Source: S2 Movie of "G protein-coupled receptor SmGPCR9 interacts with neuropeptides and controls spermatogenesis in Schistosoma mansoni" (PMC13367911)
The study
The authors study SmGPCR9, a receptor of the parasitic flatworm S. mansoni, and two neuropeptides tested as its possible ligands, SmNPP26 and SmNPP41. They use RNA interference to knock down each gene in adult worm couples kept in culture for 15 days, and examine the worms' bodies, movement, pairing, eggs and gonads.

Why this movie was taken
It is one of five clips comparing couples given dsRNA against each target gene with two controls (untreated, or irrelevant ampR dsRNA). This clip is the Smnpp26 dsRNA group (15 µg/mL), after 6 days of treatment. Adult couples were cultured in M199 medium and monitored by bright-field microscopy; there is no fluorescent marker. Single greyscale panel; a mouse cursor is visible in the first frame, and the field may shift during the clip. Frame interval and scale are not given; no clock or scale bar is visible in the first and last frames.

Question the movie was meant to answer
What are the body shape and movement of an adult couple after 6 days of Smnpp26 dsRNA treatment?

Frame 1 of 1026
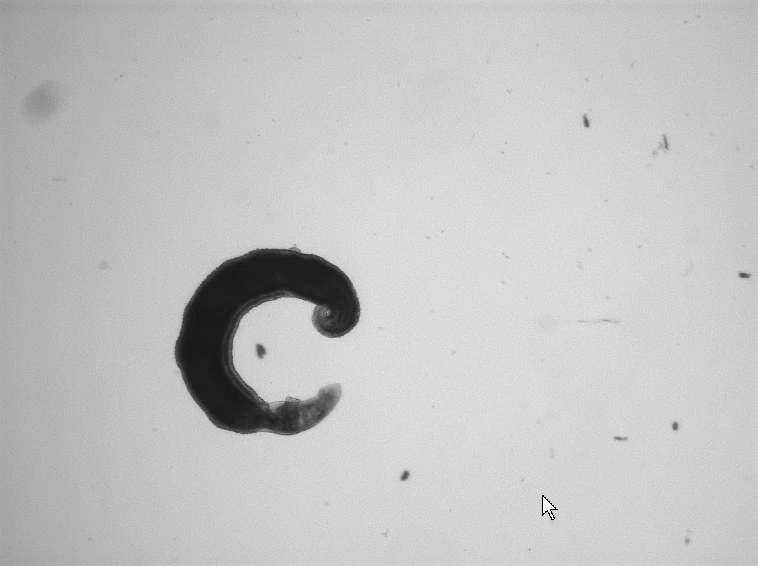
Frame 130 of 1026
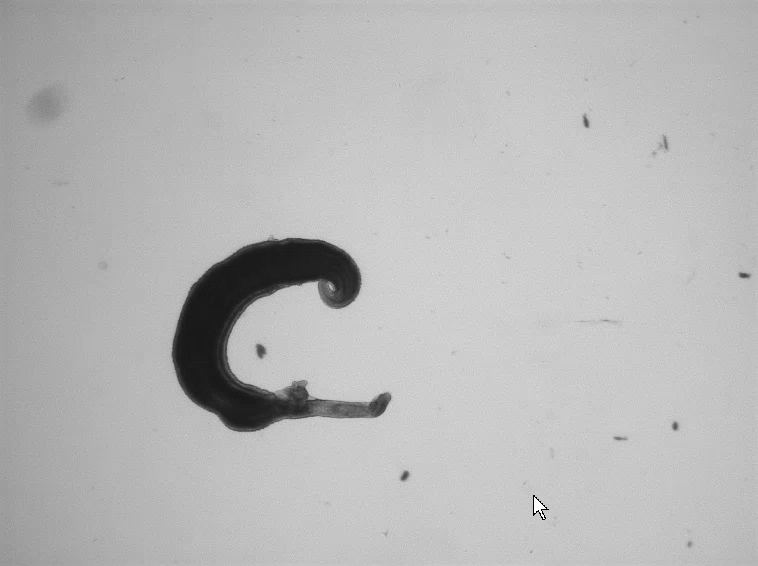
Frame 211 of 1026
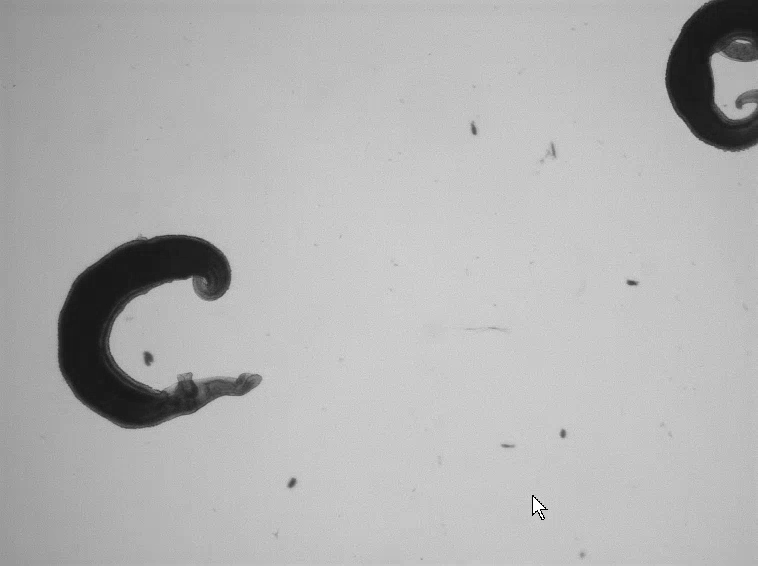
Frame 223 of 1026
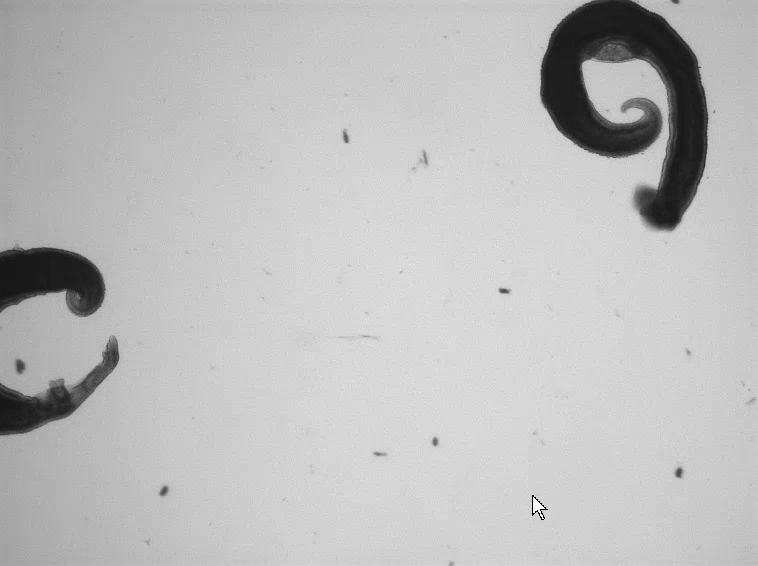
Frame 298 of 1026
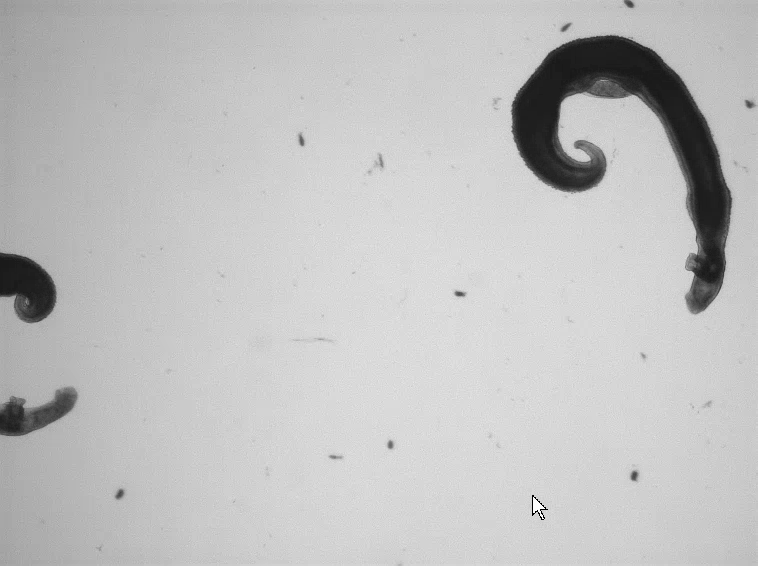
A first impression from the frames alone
Strong but reversible ventral curl with active motility after Smnpp26 dsRNA. Seen: the first male is a C with a rolled tail (1–223, 700–760) and a multi-turn coil (848–997). The second is a hook, spiral or ring (223–682). Both move throughout: the second closes and reopens his trunk (380–430), and the first tightens (868–877) and opens again (907, 936, 1024). In earlier notes, sampled ampR and untreated couples had longer bodies without rolled tails. Inference: the resting set-point may be biased toward ventral longitudinal muscle, with motor drive preserved. This differs from paralysis or fixed contracture, and a simple motile/immotile score could miss it. The group is two animals, and handling or batch effects are not excluded.

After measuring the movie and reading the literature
Knockdown worms curl tightly but keep moving
Two of two male blood flukes filmed after knockdown of one neuropeptide gene stay tightly curled towards their belly side while still moving; the paper already reports the curling and the lowered motility, and only one of the two clearly opens and closes.

What is missing comes first: the cause was not tested. There is one dsRNA sequence, no peptide rescue, no muscle recording and one Smnpp26 clip with two males. And the measurement closest to 'motor drive preserved' went partly against it.

Male schistosomes normally lie straight or gently bent. In this clip 2 of 2 males stay curled, with the sucker and the female bulge inside the bend, so the curl is ventral. The largest turn over four body widths, which does not depend on magnification, is 146 and 144 degrees, against medians of 17 in ampR and 38-41 in untreated worms. All 65 measurable Smnpp26 shapes exceed 110 degrees, against 0 of 48 in ampR; 5 of 91 untreated shapes did so, and on viewing they were a female loop and touching worms. Smgpcr9 (2 of 28) and Smnpp41 (8 of 151) pass this mark only at times of open, passing bends.

The curl is not locked in one male: he goes from ring to hook, closes and reopens within about 80 frames. The other mainly tightens and relaxes only slightly. Neither straightens. Trunk outline change is 0.06 in the tightly curled male, below ampR (0.089) and untreated (0.15-0.165), and 0.119 in the other, between them. Whole-outline motion overlaps the controls. Coils hide edges and frame intervals are unknown, but this fits the paper's lowered score better than intact drive. Shrinkage is not established: eggs are smaller in pixels here, before the days when deformed eggs are reported, so magnification probably differs.

The paper already reports strong curling from day 3, lowered motility and a possible neuromuscular role, shows the posture in Fig 5, scores motility on a graded scale and shows about 94% knockdown. The reader's remark about a motile/immotile score therefore does not fit.

The nearest other paper silenced the same gene by over 90% together with Smgpcr20 and saw no motility effect and no obvious change along the male body, so off-target or batch effects remain serious rivals. Scoring coils apart from speed has been done for a PKC inhibitor.

My reading: a dsRNA-associated ventral curl that is not paralysis (about 65%), specificity to SmNPP26 about 40%, and a shift in ventral muscle set-point inferred only. What is left as new is small: one male opens and closes, and the bend has a number.

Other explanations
1. Off-target effect of the single dsRNA, or batch/culture stress: for, the null result at similar knockdown and one dsRNA sequence; against, ampR worms are straight (0 of 48 shapes) and the paper states triplicates. About 30%. 
2. Normal transient curling, handling or clip selection: for, two animals and brief bends elsewhere; against, 65 of 65 measurable shapes over 110 deg for the whole clip. About 10% as sole cause. 
3. Fixed contracture or paralysis: excluded for male 2 (ring-hook-ring-hook within about 80 frames); for male 1 the forebody moves and the trunk shape changes, but a slowly progressive contraction is not excluded. 
4. General sickness: fits lower trunk motion and male 1's length/width 6.8; male 2 is not clearly shortened. Smgpcr9 and Smnpp41 trunks move as little without the curl, so low motion alone does not explain it. 
5. Imaging artefact: magnification probably differs, but angle per body width does not depend on it; stage moves are outside the windows used.

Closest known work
Nearest: PMC13367911 (source; opened): same curl, same lowered motility, same neuromuscular suggestion. Left as new: only that the curl is not locked (clear in 1 of 2 males) and the bend-angle numbers.
PMC10783048 (opened): same gene, culture type and ampR control; Smnpp26 alone (variable knockdown) and with Smgpcr20 (over 90% knockdown): no motility or vitality effect, no obvious change along the male body. Conflicts with the curl here.
PMC4055629 (opened): a PKC inhibitor gives extensive persistent coiling, apparently caused by males; coils counted separately from tail-tip velocity. Same posture and scoring idea; differs in being a drug, and velocity fell.
PMC9674609 (opened): CaMKII knockdown blunts movement; word search found no coiling or curling.
PMC7284125 (opened): motility screen; no coil or curl in the passages.
PMC2919380 and PMC3894222 (abstracts only): FMRFamide-like peptides and serotonin excite schistosome muscle.

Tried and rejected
Whole-outline skeleton length and net angle: unreliable for closed coils and border-touching worms; replaced by turn per 4 widths, which drops shapes enclosing holes (31 Smnpp26, 21 untreated). Apparent untreated turns above 110 deg: checked and rejected as a female loop and merged worms. Whole-outline motion as evidence of normal movement: weakened by trunk-only motion. Pale-part motion in a check (0.74-1.05 against 0.33-0.61) not used: small, edge-dominated mask that mixes forebody, tail and female. Absolute shrinkage and speed: no common scale or frame interval. Scripts that printed nothing: checks, rerun as 22 and 43.

